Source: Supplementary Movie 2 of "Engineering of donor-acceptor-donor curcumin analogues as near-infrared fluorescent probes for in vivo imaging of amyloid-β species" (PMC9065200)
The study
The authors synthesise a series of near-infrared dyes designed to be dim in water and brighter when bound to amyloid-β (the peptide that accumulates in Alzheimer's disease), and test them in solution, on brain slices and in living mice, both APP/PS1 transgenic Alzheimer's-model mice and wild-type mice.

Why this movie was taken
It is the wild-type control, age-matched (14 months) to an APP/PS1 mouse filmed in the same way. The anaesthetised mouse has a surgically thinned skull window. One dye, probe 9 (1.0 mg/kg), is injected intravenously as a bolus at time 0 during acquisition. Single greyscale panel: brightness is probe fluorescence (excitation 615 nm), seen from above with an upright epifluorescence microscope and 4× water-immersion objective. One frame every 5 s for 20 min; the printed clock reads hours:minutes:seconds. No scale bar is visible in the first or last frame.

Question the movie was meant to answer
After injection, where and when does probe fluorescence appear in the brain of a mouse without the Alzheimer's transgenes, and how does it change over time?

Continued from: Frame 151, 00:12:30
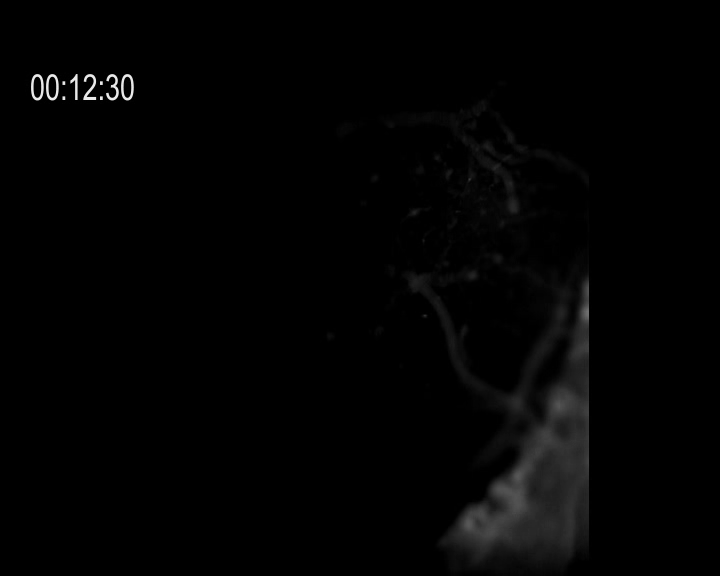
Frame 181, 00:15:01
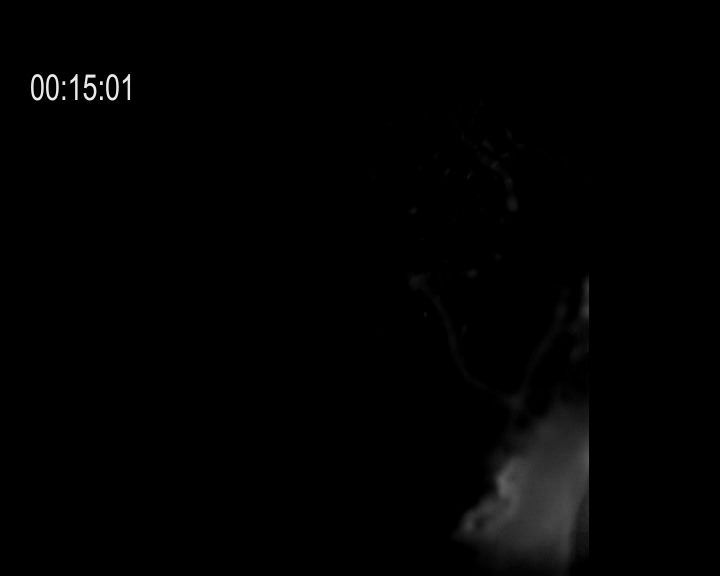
A second surge of fluorescent material reaches the mass over the lower venous trunk, while the cortical blood loses almost all visible probe 9. Around 13:10 a bright focus appears among the folded lumps. Between about 13:20 and 13:35 the darker interior fills with smooth signal, which by about 14:10 has spread toward the place where the arterial trunk and vein cross and buried the knob there, before dimming slowly. The mass had therefore not settled. Renewed seepage, or pooled fluid shifting over a clot, probably explains it. The material outshines current blood, so it may be a thick layer or hold dye from earlier leakage.

The arterial trunk and the vein crossing it look thinner as well as dimmer. The trunk's apparent width falls to less than a third as its signal nears zero, after staying constant for over 10 min, so its shallow edges are most likely dropping below the display threshold first; true narrowing cannot be excluded. The upper vein is reduced to fragments. The branched figure shrinks to a faint spot, and the pinpoint beside the arterial trunk dims too, which weakens the case for lasting retention. No tissue signal replaces the fading blood, so broad parenchymal binding remains unsupported.

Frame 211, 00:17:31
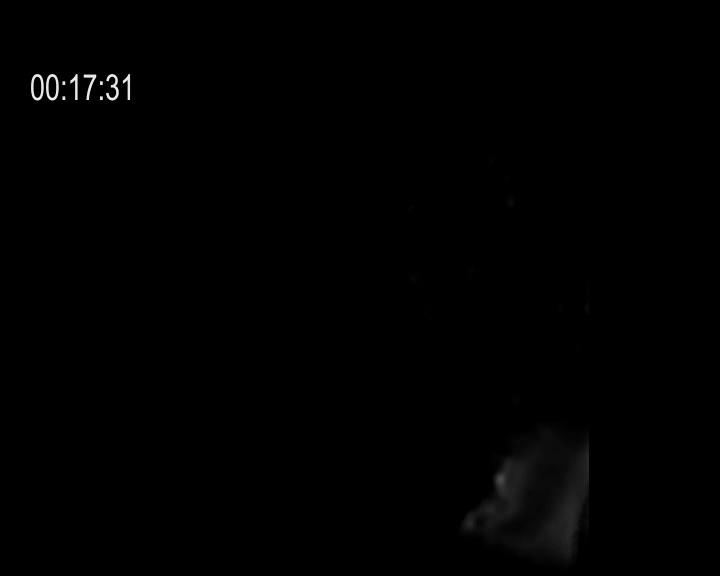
Probe 9 in the cortical blood has now fallen to the limit of detection. The arterial trunk and the vein that crosses it break into faint fragments by about 16:15 and are almost gone by 16:40. Only weak spots remain at venule tips and where vessels cross, probably because blood columns are deepest or overlie one another there. The vessels fade in place, which fits falling dye in plasma, with possible photobleaching, better than vessel closure. The pinpoint beside the arterial trunk and the branched figure fade as well, so neither shows lasting retention.

The second surge over the venous trunk is also ending. The mass's smooth interior dims faster than its margins, and its edge nearest the vessel crossing recedes, probably as a thin fluid layer bleaches, drains or washes into the immersion water. A compact spot on the lumpy margin sharpens by 15:26 and outlasts its surroundings, perhaps dye held in clot or a small seepage site.

No plaque-like or diffuse tissue signal remains as the blood darkens. This argues against strong parenchymal retention in this wild-type mouse, although weak binding could lie below the display threshold.

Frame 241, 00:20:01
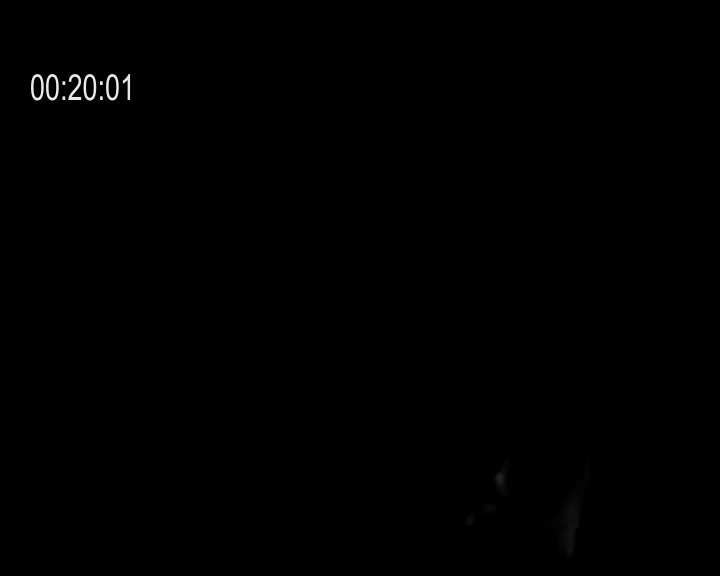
Probe 9 in the cortical blood has now dropped essentially below detection. The last spots, at venule tips and where an artery crosses a vein, fade in place and are almost all gone by about 18:46. Blood is presumably still flowing unseen, because these images no longer report flow.

The material over the lower venous trunk receives no visible third surge. Its smooth interior darkens first, leaving the lumpy margin and a strip on the far side as separate remnants by about 19:11, and both keep fading. The compact spot on the margin dims in place, without pulsing or spreading, which fits dye held in thick clot or tissue better than the active seepage site I also suggested.

Over 20 min, probe 9 filled arteries, then veins, and faded with no lasting signal in the cortex. This wild-type brain therefore shows no strong retention, as expected without plaques. Weak binding may lie below the display threshold, photobleaching may exaggerate the clearance, and specificity for amyloid-β needs the APP/PS1 comparison.

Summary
Endothelial cells with tight junctions separate the blood from the cortex, so an injected dye first reports circulation. Probe 9 filled several probable pial arterial trees by 00:10 and began entering veins by 00:15. The bolus crest was in the veins by 00:20, while the arteries were already dimming as the dose mixed into the blood volume. The upper vein's territory drained late, keeping saturated patches until about 00:50. After a pause between about 01:00 and 01:25, arteries and veins faded together over many minutes. Removal by liver and other organs probably drove this, with possible photobleaching.

A small branched figure brightened by 03:15, but later faded faster than the blood. At 05:55, fluorescent material, probably leaked blood or plasma, began covering the place where the lower venous trunk and main arterial trunk meet the window margin. It became lumpy by 09:55 and received a second surge from about 13:10. The arterial trunk was among the last large vessels visible; nearly all vessels were lost by 16:40, and by 20:01 essentially only remnants of this mass remained. No plaque-like spots or lasting diffuse signal appeared in the tissue.

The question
Probe fluorescence appears in arteries within 10 s and in veins by 15 s, peaks during the first pass, then declines until the cortex is essentially dark at 20:01. Frames 00:10 to 00:25 show the filling sequence; 02:35, 10:20 and 20:01 show the decline. Haze between vessels largely fades with the blood.

The movie answers the visible time course clearly, but tissue entry only partly. Saturation, scattered light and the display threshold could hide slight barrier crossing or weak binding, while photobleaching, focus shifts and the spreading mass complicate clearance. In the companion APP/PS1 movie, vessels and scattered specks are still visible at 20:01, whereas this cortex is nearly black. That animal's large veins also filled later, and its blood stayed bright longer, so different dye delivery, clearance or display settings could contribute as well as amyloid binding. With one mouse of each kind, this is a useful control but not proof of specificity.

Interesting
1. The upper vein's territory washed out later than its neighbours (00:25 to 00:50), and its far end was still brightening at 00:40. This could mean slower capillary transit or longer feeding paths in aged cortex. I am moderately sure of the delay, less of its cause, because saturation hides the peaks. Faster, unsaturated imaging with an inert plasma dye and red-cell velocity measurements would test it.

2. A branched figure below the upper vein brightened by 03:15 as blood dimmed, then faded. It could be a perivascular macrophage, a vessel wall or a slow capillary briefly holding probe. My confidence is low, since the cortex slipped slightly sideways during the rise and a focus change may have revealed it. Two-photon stacks with macrophage and vessel-wall labels would help.

3. Fluorescent material covered the lower venous trunk from 05:55, with a second surge from about 13:10. I am confident that it spread, but less so that it was renewed bleeding from bone or meninges rather than pooled fluid shifting. Brightfield imaging, labelled red cells and fibrin, and later histology could separate bleeding, clot and displaced tissue.

